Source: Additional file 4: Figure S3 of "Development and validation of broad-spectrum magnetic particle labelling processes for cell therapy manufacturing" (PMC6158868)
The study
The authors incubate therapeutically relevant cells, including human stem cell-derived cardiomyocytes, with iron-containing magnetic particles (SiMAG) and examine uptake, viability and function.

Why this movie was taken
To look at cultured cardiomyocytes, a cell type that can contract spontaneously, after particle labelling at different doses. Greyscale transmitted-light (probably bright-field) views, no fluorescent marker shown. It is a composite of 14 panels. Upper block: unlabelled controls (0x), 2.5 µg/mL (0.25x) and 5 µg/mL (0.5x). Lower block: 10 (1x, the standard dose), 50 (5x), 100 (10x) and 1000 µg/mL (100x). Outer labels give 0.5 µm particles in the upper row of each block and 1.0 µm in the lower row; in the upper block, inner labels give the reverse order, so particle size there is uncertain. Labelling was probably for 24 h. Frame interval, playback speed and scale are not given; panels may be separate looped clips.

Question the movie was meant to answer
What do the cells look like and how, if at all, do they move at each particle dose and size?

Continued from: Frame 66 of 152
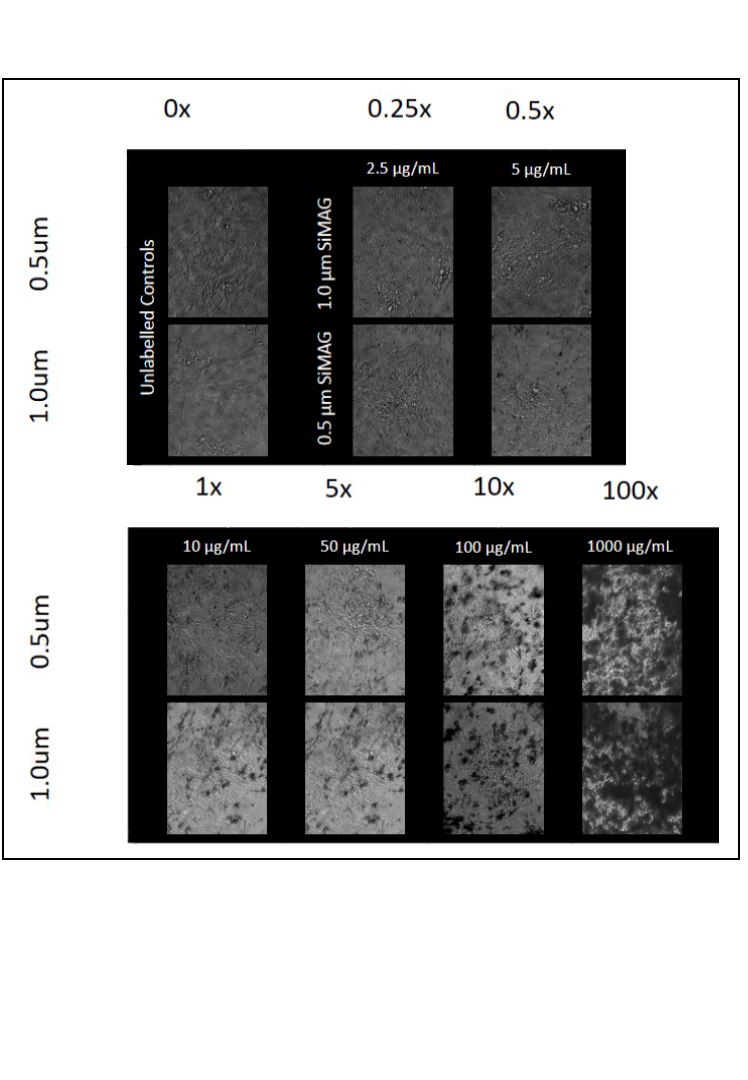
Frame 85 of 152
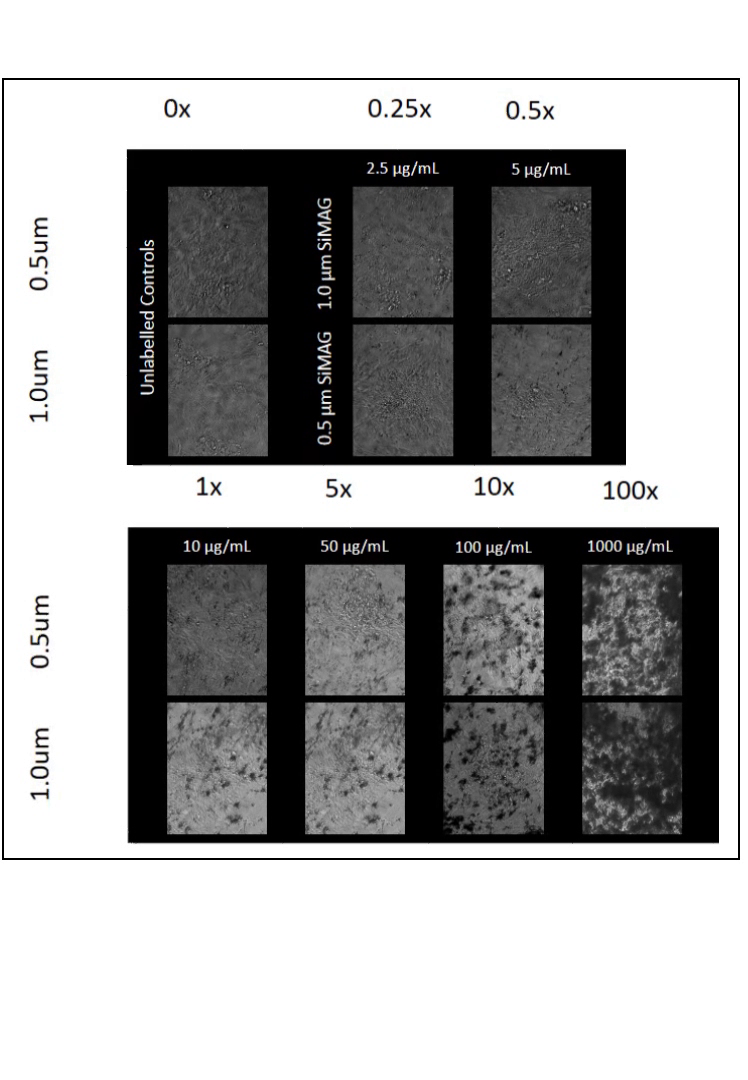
Every cardiomyocyte sheet contracts and relaxes again, with excursions within about a tenth of those in the previous cycle. The 1.0 µm sheets at 10 and 50 µg/mL shorten toward the ridges across their middle, dragging clumps with them, and are fully relaxed by the end. The two follow the same path about three to four frames apart, which fits one clip shown twice, so they do not count as two doses responding alike.

Complete recoil, again in the controls and at every dose, argues against a sustained contracture, in which persistently high calcium would keep cross-bridges cycling. Only the 2.5 µg/mL sheet with two dense foci is still partly shortened, because its beat falls latest in the clip.

Since the same beats probably replay, their constancy is no measure of regular rhythm. It shows that particle-laden layers can shorten and recover, but not how often they do so.

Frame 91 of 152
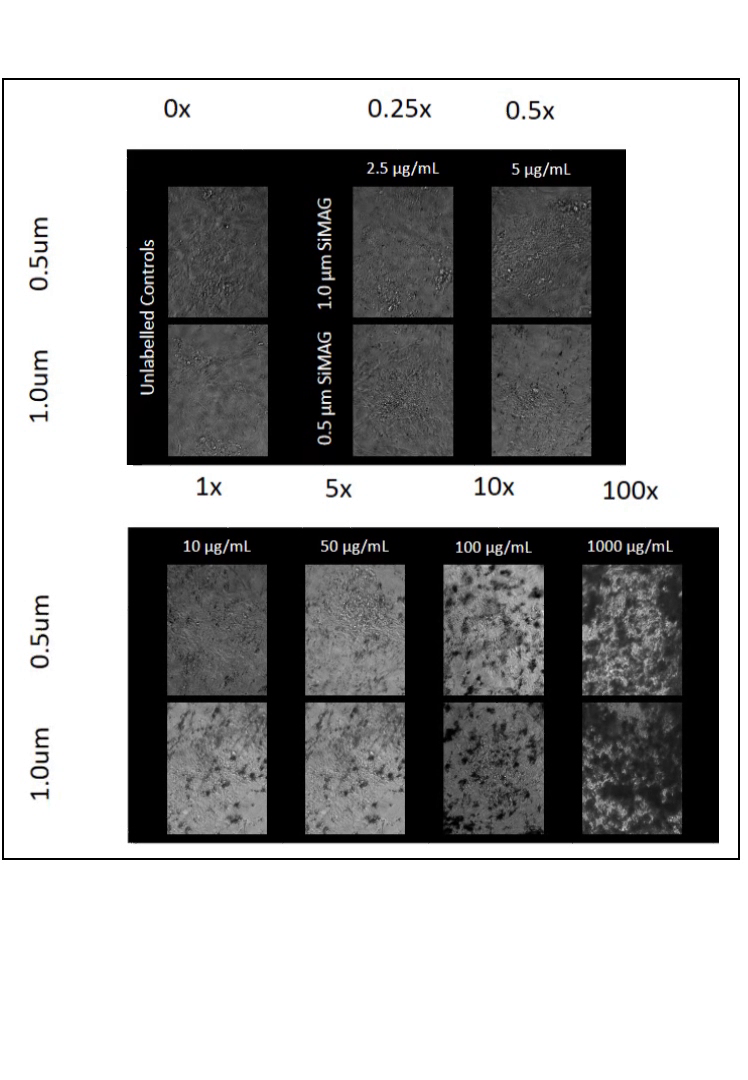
The cardiomyocytes pass through the relaxed phase. The 2.5 µg/mL sheet with two dense foci recoils to rest, and all other sheets keep their positions, including the 0.5 µm cultures at 10, 50 and 100 µg/mL.

Ridges and specks in those cultures gain detail without any displacement. The controls gain detail at the same time, so this is a video effect with no bearing on shortening or particle uptake. The actual beats displace the tissue by up to two hundredths of a panel width; nothing of that kind occurs here once the late sheet has relaxed.

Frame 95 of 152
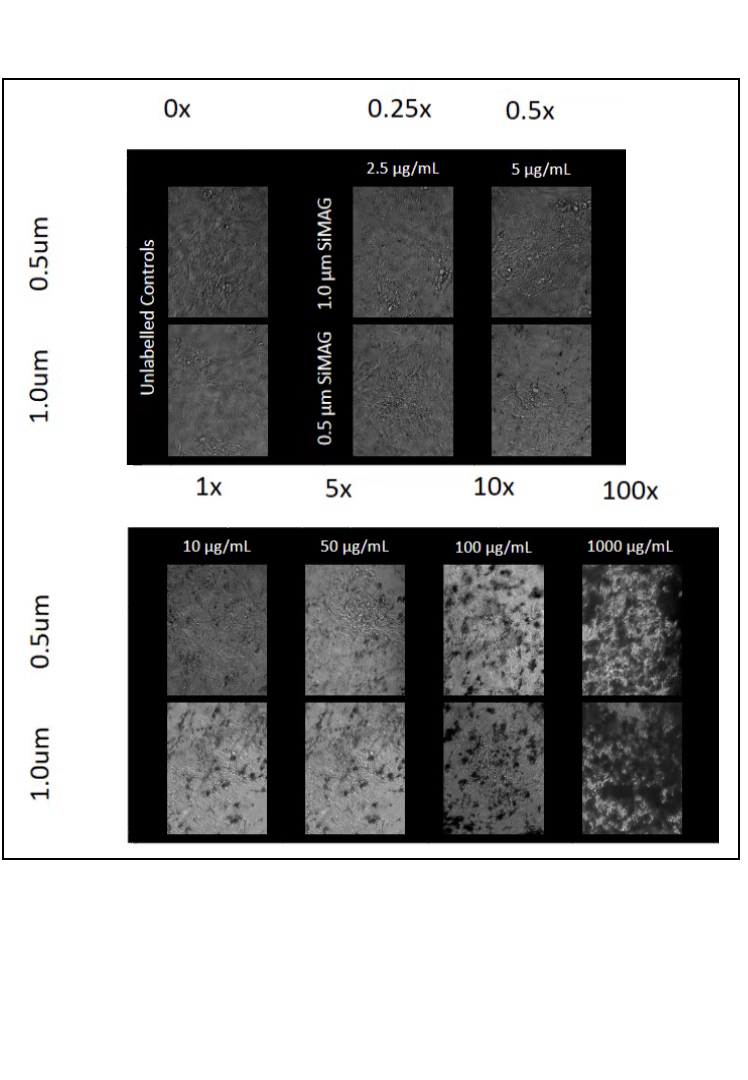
The cardiomyocyte sheets remain at rest, apart from a slight shift in the 5 µg/mL sheet with slanting ridges that may be the first part of its next shortening. No clump at 100 or 1000 µg/mL is displaced, and the controls hold their positions.

Edge shading returns in one step in the 0.5 µm panels at 50 and 1000 µg/mL and then holds. It also alters the look of the specks at 50 µg/mL, so these should not be read as cells relaxing. A twitch would rise and decay with calcium release and reuptake, as the measured beats do; this step probably marks another clip start.

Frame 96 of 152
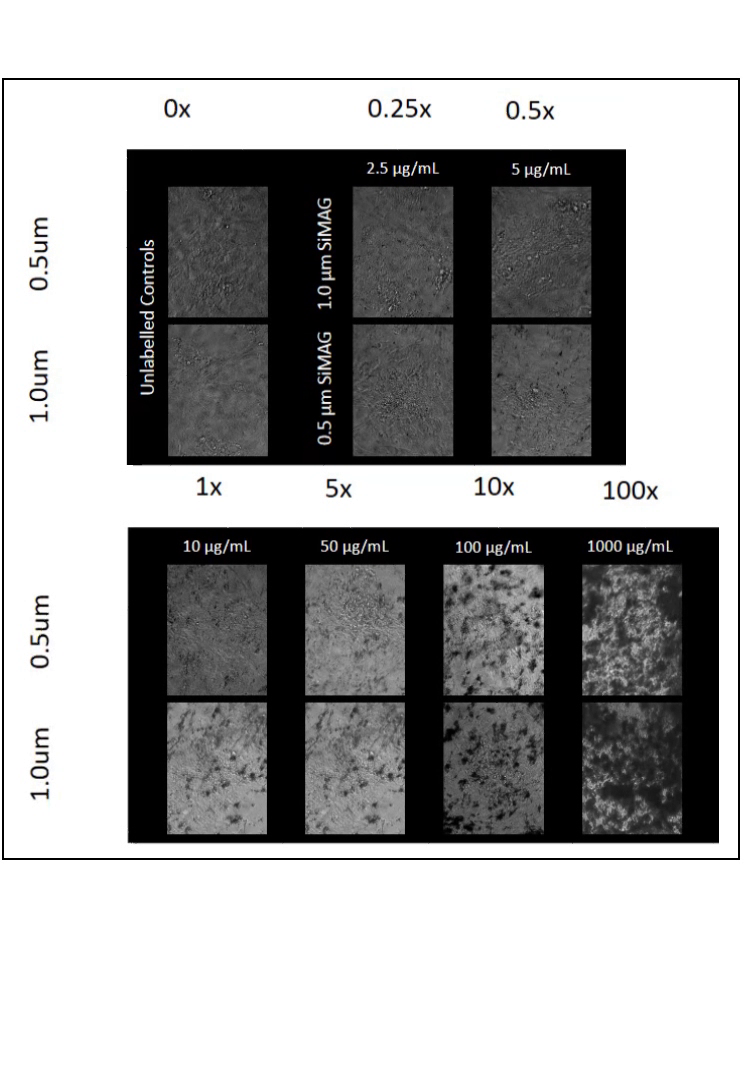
Cardiomyocytes in the 5 µg/mL sheet with slanting ridges and in the 0.5 µm sheet at 1000 µg/mL begin another contraction in this single frame, while the controls and other doses stay relaxed. Particle clumps at 1000 µg/mL shift with the cells, as they did at earlier onsets.

At 50 µg/mL (0.5 µm) only the edge shading clears; its ridged patch has not yet moved. The combination repeats what happened at frames 36 and 66, exactly 30 frames apart. Stem cell-derived cardiomyocytes usually vary a little from beat to beat and separate dishes have no shared pacemaker, so the exact timing belongs to looped clips. The shortening itself is real, because it displaces texture and clumps and has reversed each time so far.

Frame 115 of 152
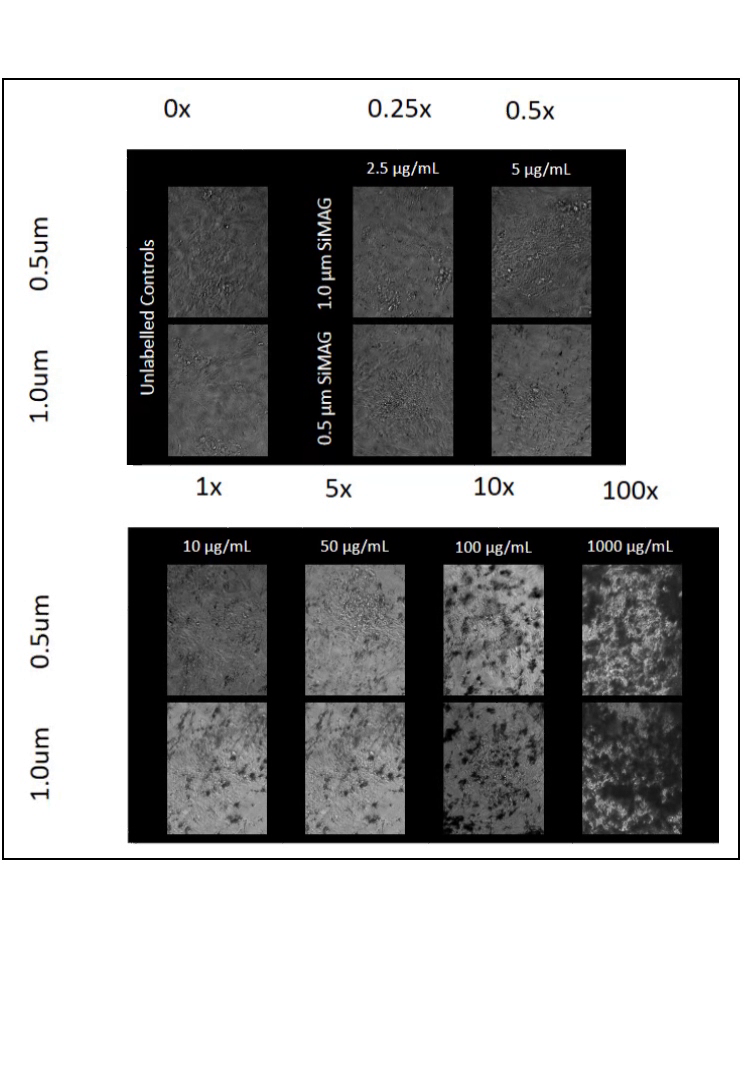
Every cardiomyocyte sheet completes another beat, and all are relaxed or nearly so at the end. The ridged patch at 50 µg/mL (0.5 µm) again draws cells in from below and above, and clumps at 100 µg/mL are dragged and released. Such convergence indicates that stronger contraction in the patch outcompetes the surrounding layer, which is stretched and then recoils. In the 1.0 µm sheet at 1000 µg/mL movement is small and patchy, but rises and falls at its usual point.

At 10 µg/mL (0.5 µm), specks soften as the sheet moves and remain softer after it has recoiled. Detail falls in the controls too, so this is a video effect and no evidence of particle uptake.

The layers stay attached through contraction, with no detachment where cells can be seen. Adhesion therefore withstands the pull at every dose where it can be judged.

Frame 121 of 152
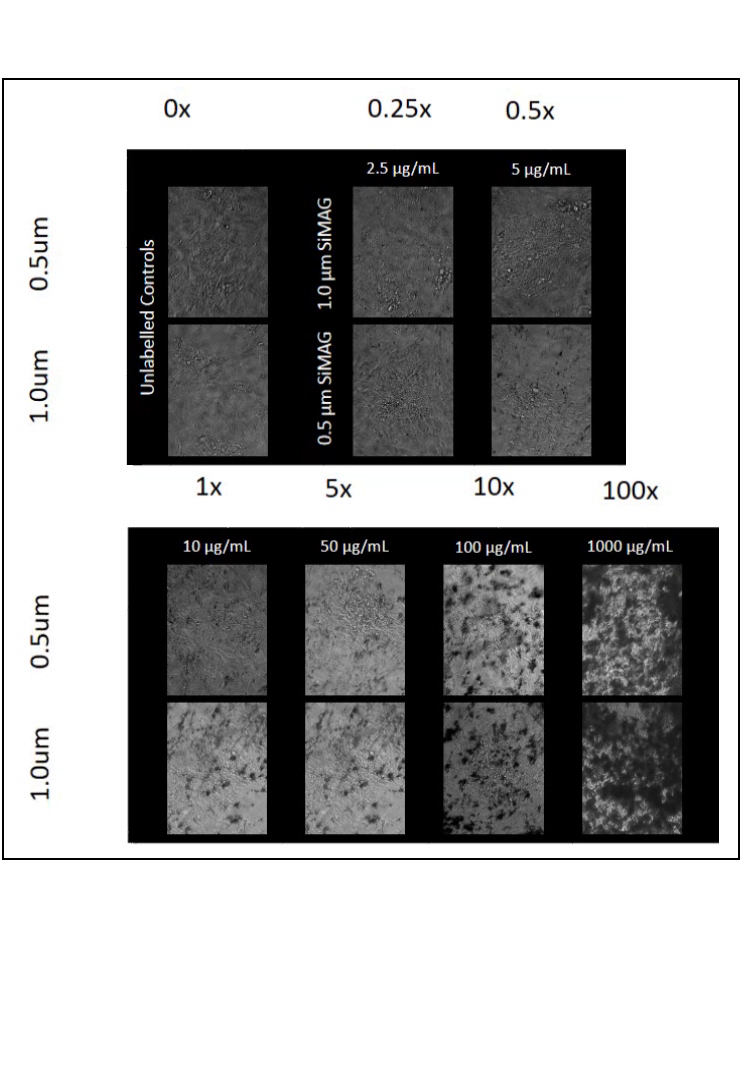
The cardiomyocyte sheets are at rest at every dose throughout this interval. Ridges at 10, 50 and 100 µg/mL (0.5 µm) look crisper and specks change slightly, but no cell or clump is displaced.

The controls become crisper at the same time, and similar sharpening came in each earlier pause. Real shortening in these sheets moves the tissue and reverses within several frames, so a lasting gain in detail without movement is a video effect and says nothing about contraction or dose.

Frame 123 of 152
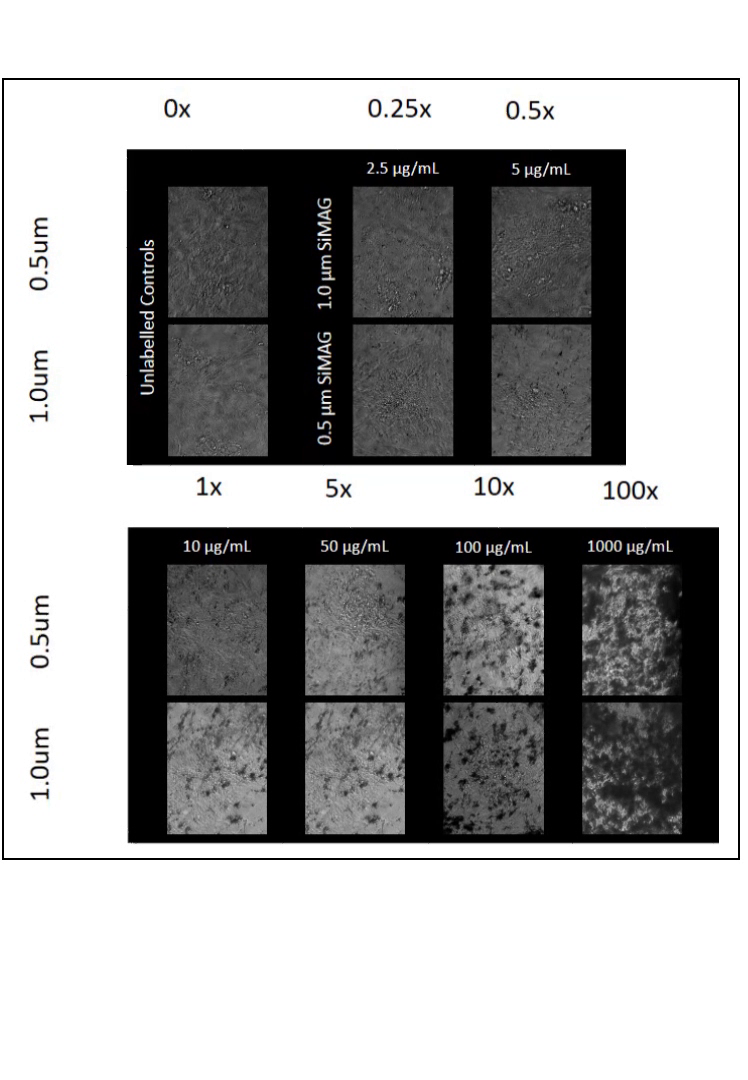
The cardiomyocyte sheets stay relaxed at nearly every dose. Only the 5 µg/mL sheet with slanting ridges shows a slight shift, perhaps the first part of its next contraction; the dense foci at 2.5 µg/mL and the clumps at 100 and 1000 µg/mL do not move.

Edge shading returns in the 0.5 µm panels at 50 and 1000 µg/mL without displacing what lies beside it. It is not a contraction wave, which would deform the tissue as excitation spread through gap junctions, and it again falls just before the early-beating dishes would be expected to shorten.

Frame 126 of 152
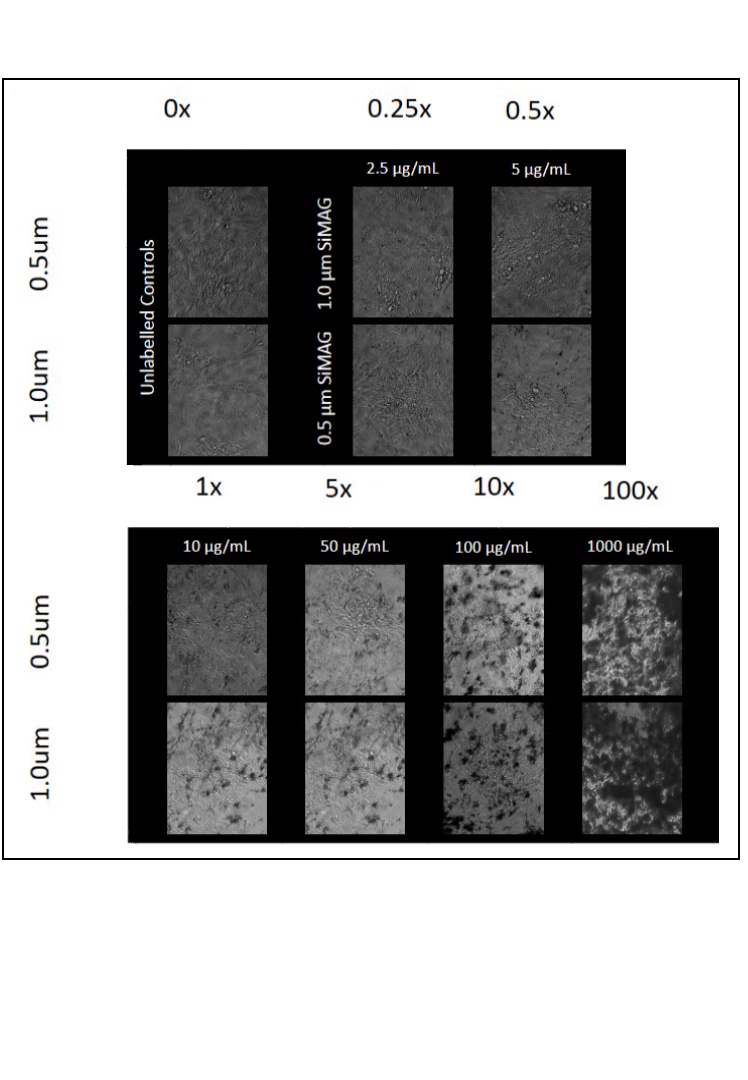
Cardiomyocytes in the 5 µg/mL sheet with slanting ridges and in the 0.5 µm sheet at 1000 µg/mL start their next contraction at the end of this interval. All other sheets, including the controls, are still relaxed.

Edge shading clears at 50 and 1000 µg/mL (0.5 µm) in the same frame, the fourth such coincidence at 30-frame spacing after frames 36, 66 and 96. Spontaneous pacemaking in separate dishes would be expected to drift out of phase, so the common timing comes from looped clips.

Watching longer therefore adds repeat views of one recorded beat per dish. That is enough to show that shortening is possible at the highest dose, but too little to estimate rate, arrhythmia or missed beats.

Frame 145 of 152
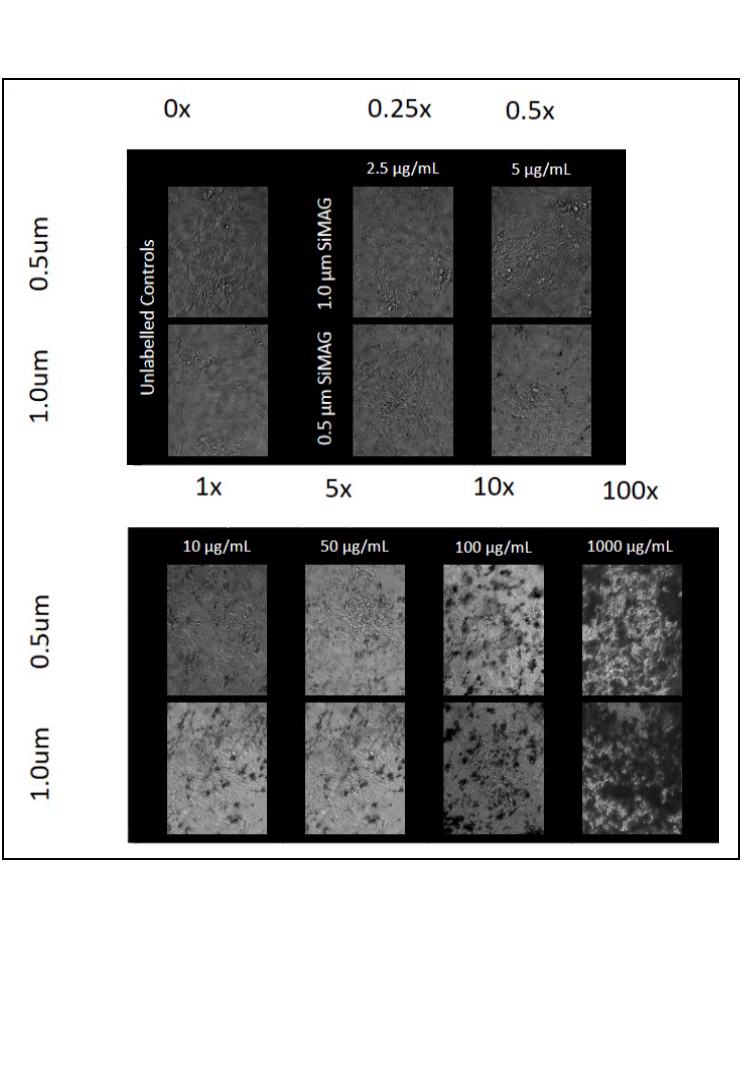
Every cardiomyocyte sheet shortens and relaxes once more, in the same order and by much the same amount as before. By the end only the 2.5 µg/mL sheet with two dense foci is still partly shortened. Controls, low-dose sheets and particle-covered layers all return to their resting arrangement, and the clumps recover their spacing.

Such reversible shortening implies that calcium release, sarcomere sliding and relaxation can operate in all these layers, but the movie reports only the mechanical end of that chain. Size and timing of the calcium transient, conduction through gap junctions and the share of cells that fire remain unknown; calcium or voltage imaging of the same sheets would show them. Cells that are merely pulled by beating neighbours would also move, so motion does not prove that every particle-laden cell is contracting. This is a particular concern at 1000 µg/mL (1.0 µm), where movement is smallest and most cells are hidden.

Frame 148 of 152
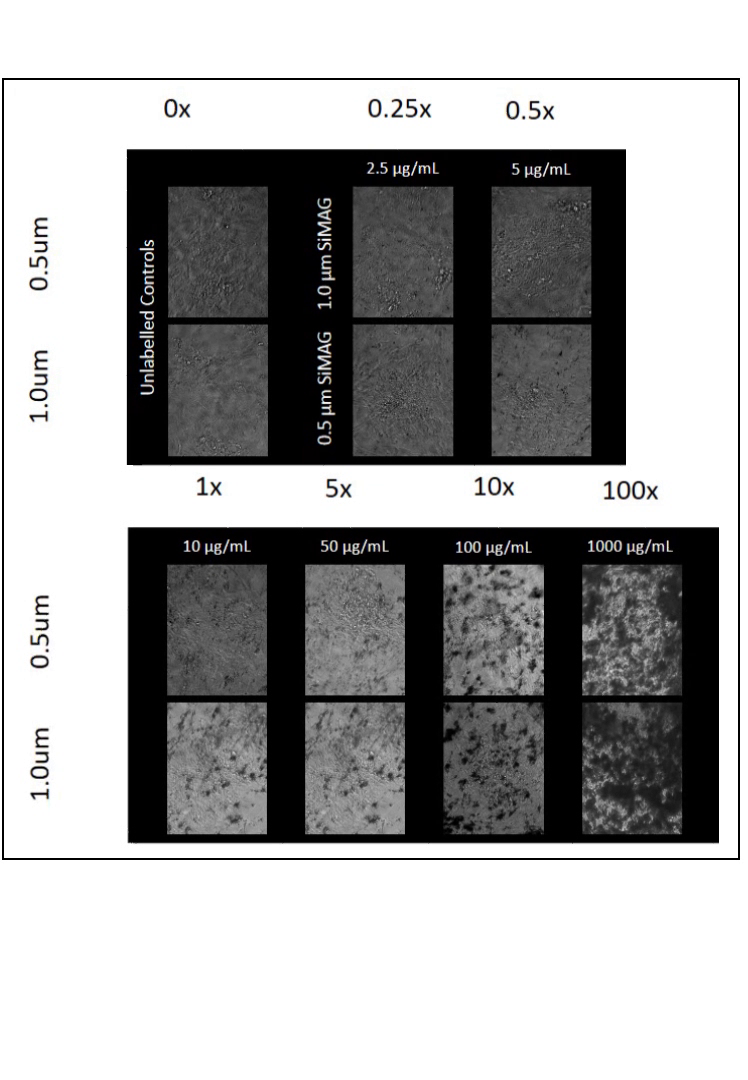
The cardiomyocytes return to rest as the 2.5 µg/mL sheet with two dense foci, once more the last to beat, finishes its recoil. All other sheets keep their positions.

Ridges at 10, 50 and 100 µg/mL (0.5 µm) sharpen without moving, and the controls sharpen with them, as in the earlier pauses. These texture changes are therefore unrelated to shortening. The contractions in these same cultures fall earlier in the cycle and displace cells and clumps.

